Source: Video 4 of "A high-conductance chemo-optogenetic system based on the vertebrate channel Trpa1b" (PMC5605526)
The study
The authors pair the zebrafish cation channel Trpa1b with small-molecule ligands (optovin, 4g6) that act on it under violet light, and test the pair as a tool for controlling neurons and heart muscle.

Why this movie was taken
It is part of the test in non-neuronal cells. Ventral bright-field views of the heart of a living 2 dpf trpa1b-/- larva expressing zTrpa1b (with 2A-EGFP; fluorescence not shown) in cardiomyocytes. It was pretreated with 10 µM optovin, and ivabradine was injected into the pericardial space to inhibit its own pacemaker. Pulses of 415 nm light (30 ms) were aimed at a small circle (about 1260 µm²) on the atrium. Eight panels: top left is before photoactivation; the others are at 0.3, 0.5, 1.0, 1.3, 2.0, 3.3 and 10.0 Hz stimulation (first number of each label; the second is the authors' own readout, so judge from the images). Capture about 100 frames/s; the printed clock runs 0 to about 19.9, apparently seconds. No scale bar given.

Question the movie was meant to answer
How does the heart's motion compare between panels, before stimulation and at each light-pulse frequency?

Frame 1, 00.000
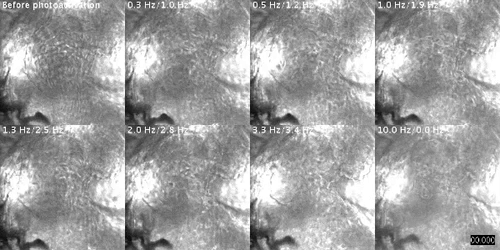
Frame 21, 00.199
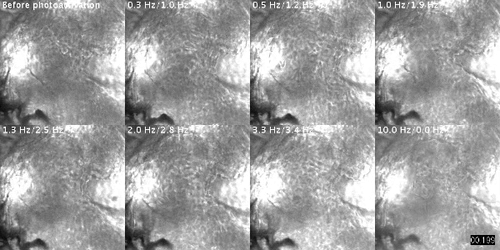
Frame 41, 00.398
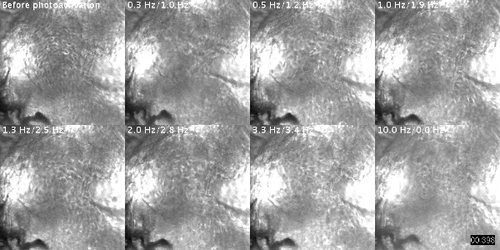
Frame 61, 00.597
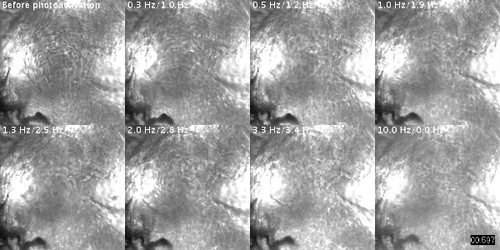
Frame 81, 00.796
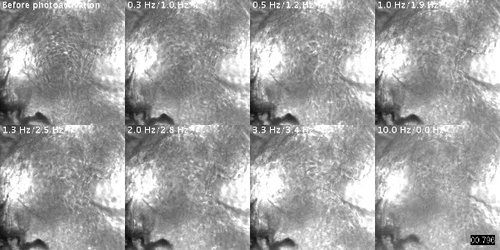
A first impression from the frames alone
The 10 Hz heart appears held contracted and poor in blood-cell texture, not paused in diastole. Seen: no rhythmic motion in any sampled frame or in the kymograph. The texture is smoother than in every beating panel, and pigment and tissue edge sit near where contractions pull them in the other panels. The unstimulated heart, when it pauses, is instead full and arc-textured. The heart is already still at the first frame, so the onset was not recorded. Established: zTrpa1b passes calcium, and sustained depolarisation inactivates sodium and calcium channels. Inference: calcium entry or depolarisation may sustain tension, a light-driven contracture that empties the chamber. Only a small atrial circle is lit, so a whole-heart effect would need current spread or loss of the drive to the ventricle.

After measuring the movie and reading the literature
Fast light pulses lock a heart contracted
In one fish larva, light pulses ten times a second stop the heart with its surroundings pulled in as at the peak of a beat, not relaxed, which fits the tetanic arrest the authors already describe.

What the movie cannot tell comes first: it holds one arrested heart, no calcium or voltage, no onset or release, and walls too faint to outline a chamber. The cause of the arrest is therefore untested here. What can be tested is posture, because each beat tugs on a pigment patch at lower left and a tissue edge at right.

The heart is still. Apart from one whole-view twitch near frame 1633 and a few small transients, frame-to-frame change stays at the resting floor. The light spot pulses at 9.7 Hz, but the pigment edge shows no such rhythm. The same edge recovers the printed beat rates in the other panels.

Its surroundings are held as in contraction. Relaxed stimulated hearts put the pigment edge at 112-114 px and peaks of beats at 109-111 px; at 10 Hz it stays at 109.3. The picture matches systolic frames better than diastolic ones in 7 of 7 panels, with control templates behaving properly, and still does when panel drift is allowed. Three results go the other way. After registration the pigment is nearer the peak in 6 of 7 panels, not 7; the heart interior favours systole in 6 of 7; and the edge passes the normal peak in only 4 of 7. The first two exceptions are the unstimulated panel, which registers worst. Held contracted is thus very likely, not certain. The smooth grain is no sign of missing blood, since static body tissue lost the same contrast.

The likeliest cause, by inference, is cation entry through zTrpa1b. The optovin current decays over about 11 s, so pulses 0.1 s apart should add up, and beats at 3.3 Hz are already shallow. Calcium overload and maintained depolarisation cannot be separated.

The paper says this itself: the heart "entered a tetanic state", attributed to calcium overload, and Figure 5b plots zero beats at 10 Hz. Its text says 3 Hz, while movie and figure show beating at 3.3 Hz. Supplementary S3 shows only dark heart rates. The 4g6 movie beats in 8 of 8 panels but stops at 3.3 Hz, so the arrest could not be repeated. The nearest outside paper, PMC10435232, measured raised calcium with contraction under a cation channelrhodopsin in zebrafish hearts.

The posture claim is supported in one heart, the blood claim is not, and the substance is already in print. What is left is a measurement that "tetanic" fits the pictures.

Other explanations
1. Relaxed arrest with a full heart: against, systolic match in 7 of 7 panels and edges displaced in the direction of a beat; for, the unstimulated-panel exceptions in a check. About 6%.
2. Drift or changed body position that mimics systole: for, registration offsets of up to 1.25 px and a poor upper-right patch (0.36-0.42); against, systole still wins after shifts are allowed, and stimulated relaxed positions remain 3.3-4.6 px from the 10 Hz edge after correction. About 6%.
3. Focus or contrast change: real, and explains the smooth texture; it does not by itself move edges along the beat axis.
4. Fine fibrillation or 10 Hz twitching: none in the pigment edge, but motion below about 0.1 px would be missed. Low.
5. Irreversible injury rather than reversible tetany: untested, since release is not shown. It could coexist with contraction.

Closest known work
PMC5605526 (source, opened at passages): same heart, same arrest, same reading. Left as new: only a measurement that the held posture is systolic-like in this one heart, and that the movie places arrest at 10 Hz rather than 3 Hz.
PMC10435232 (opened at passages): nearest outside paper. Cation channelrhodopsins in zebrafish cardiomyocytes cause arrest; KnChR raises GCaMP6s signal and induces contraction, GtACR1 lowers it and relaxes the heart. Same: cation conductance opened by light, contracted arrest. Differs: channel, 4 dpf, whole heart lit for 100 ms, calcium measured.
PMC4293673 (not opened, abstract only): calcium extrusion defects in tremblor give uncoordinated contraction; genetic cause.

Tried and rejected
Blood-cell depletion: rejected as unsupported. Residual 10 Hz twitching: spectrum with the light spot as positive control, none in the pigment edge. "Beyond peak systole" at every rate: dropped, it holds in only 4 of 7 panels after registration. First pigment tracker locked on a wrong edge and was replaced. Chamber area: walls too faint to outline.

